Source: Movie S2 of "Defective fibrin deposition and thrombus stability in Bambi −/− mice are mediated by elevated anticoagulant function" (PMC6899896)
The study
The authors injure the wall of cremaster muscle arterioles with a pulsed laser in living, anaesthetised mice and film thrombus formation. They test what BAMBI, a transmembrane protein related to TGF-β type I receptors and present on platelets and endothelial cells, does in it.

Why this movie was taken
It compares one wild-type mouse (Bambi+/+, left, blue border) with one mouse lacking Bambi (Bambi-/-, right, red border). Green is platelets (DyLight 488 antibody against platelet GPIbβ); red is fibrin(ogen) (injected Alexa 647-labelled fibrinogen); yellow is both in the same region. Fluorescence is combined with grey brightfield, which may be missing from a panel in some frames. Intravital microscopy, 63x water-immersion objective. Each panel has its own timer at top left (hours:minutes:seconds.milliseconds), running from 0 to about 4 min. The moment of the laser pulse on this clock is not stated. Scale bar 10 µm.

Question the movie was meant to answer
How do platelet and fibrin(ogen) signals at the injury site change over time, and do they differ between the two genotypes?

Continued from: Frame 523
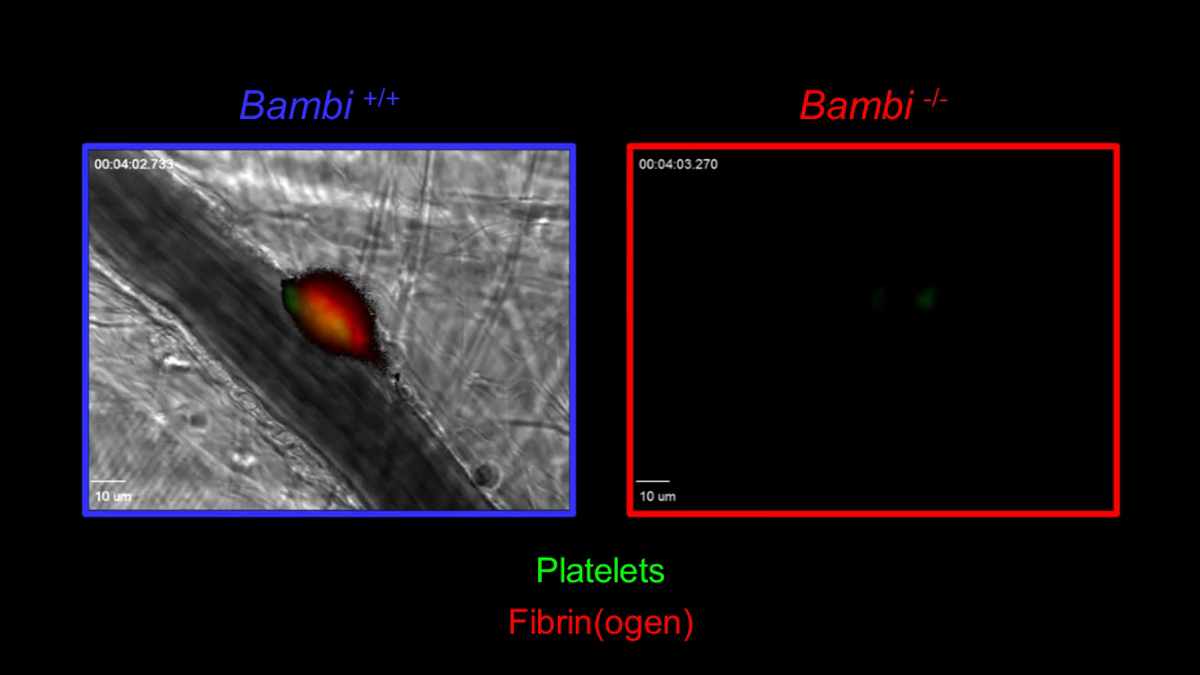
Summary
Injured arteriole wall captures platelets. In other laser-injury studies, thrombin, ADP and thromboxane activate these platelets, αIIbβ3 links them, and thrombin forms fibrin along the activated endothelium, even when platelets are blocked (PMC10231993), while blood flow strips weak bonds.

Both vessels begin clear of thrombus. Wall damage appears by 15.8 s in wild type and by 21.7 s in the knockout, where dark material, probably red cells, lies outside the wall. Platelets follow within about three seconds in each. Wild-type platelets fill half the lumen or more by 24 s and peak at about 34 s; fibrin(ogen) appears on the injured-wall side at 27–28 s. From 38 s the thrombus stretches along the vessel and sheds repeatedly, with losses by 46.7, 60.7 and 67.7 s, leaving a compact core. Regrowth at about 130–150 s and 202–218 s is largely lost again. Fibrin(ogen), nearly level until about 150 s, then rises roughly fivefold and is still rising at 243 s, when a fibrin(ogen)-rich core remains with a small platelet cap.

Knockout platelets appear at about 23 s, form a smaller clump that is clear by 38 s, flatten by 84 s and lose most of their mass by 97 s. They barely rebuild, and fibrin(ogen) is never detected.

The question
The movie answers partly. It clearly shows how the signals change in these two vessels, but not that BAMBI causes the difference. Wild-type platelet signal rises quickly, peaks at 34 s, then falls and rebounds in waves; fibrin(ogen) starts later, stays at the injury and accumulates mostly after 150 s, so the two signals move in opposite directions overall (frames at 38, 65, 177 and 243 s). Knockout platelet signal is smaller at 38 s, comparable in size around 65–72 s, and nearly gone after 97 s; fibrin(ogen) stays undetected through 243 s. One vessel per genotype, possibly unequal injury and saturated platelet display prevent a general or quantitative conclusion. Global knockout also cannot separate platelet from endothelial BAMBI.

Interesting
Wild-type platelets that stay overlap fibrin(ogen), while fibrin(ogen)-poor tails shed. Fibrin may anchor the core, or tighter packing and stronger activation may. The association is clear, the cause uncertain. In a companion movie of this study, hirudin-treated wild-type vessels hold only small, passing platelet clumps, but hirudin blocks platelet activation by thrombin too. Blocking only fibrin polymerisation, with P-selectin labelling, could separate these.

Wild-type platelets regrow in waves after losses, while fibrin(ogen) builds late. Other laser-injury thrombi typically grow, shrink and then stabilise (PMC13004377); the rebounds here suggest thrombin or ADP persists at the wall, though changed flow may favour capture. I am confident of the late fibrin(ogen) rise and fairly sure of the waves, but unsure of the driver. Thrombin sensors and P2Y12 blockade begun after the first shedding would help.

Knockout platelets attach promptly and grow, yet retain little and show no visible fibrin(ogen). Loss of BAMBI might weaken thrombin generation or thrombus stability more than first adhesion. A simply milder injury fits less well, because the knockout wall seems to have been breached, but injury size was not measured. In a companion movie, a knockout vessel given anti-TFPI antibody shows fibrin(ogen) and keeps platelets, whereas one given control IgG shows no evident fibrin(ogen) and loses its large thrombus. This hints at excess restraint of coagulation. Confidence is low to moderate. Injury-matched replicates, thrombin measurement, and bone-marrow chimeras or cell-specific knockouts would test this and locate the responsible BAMBI.

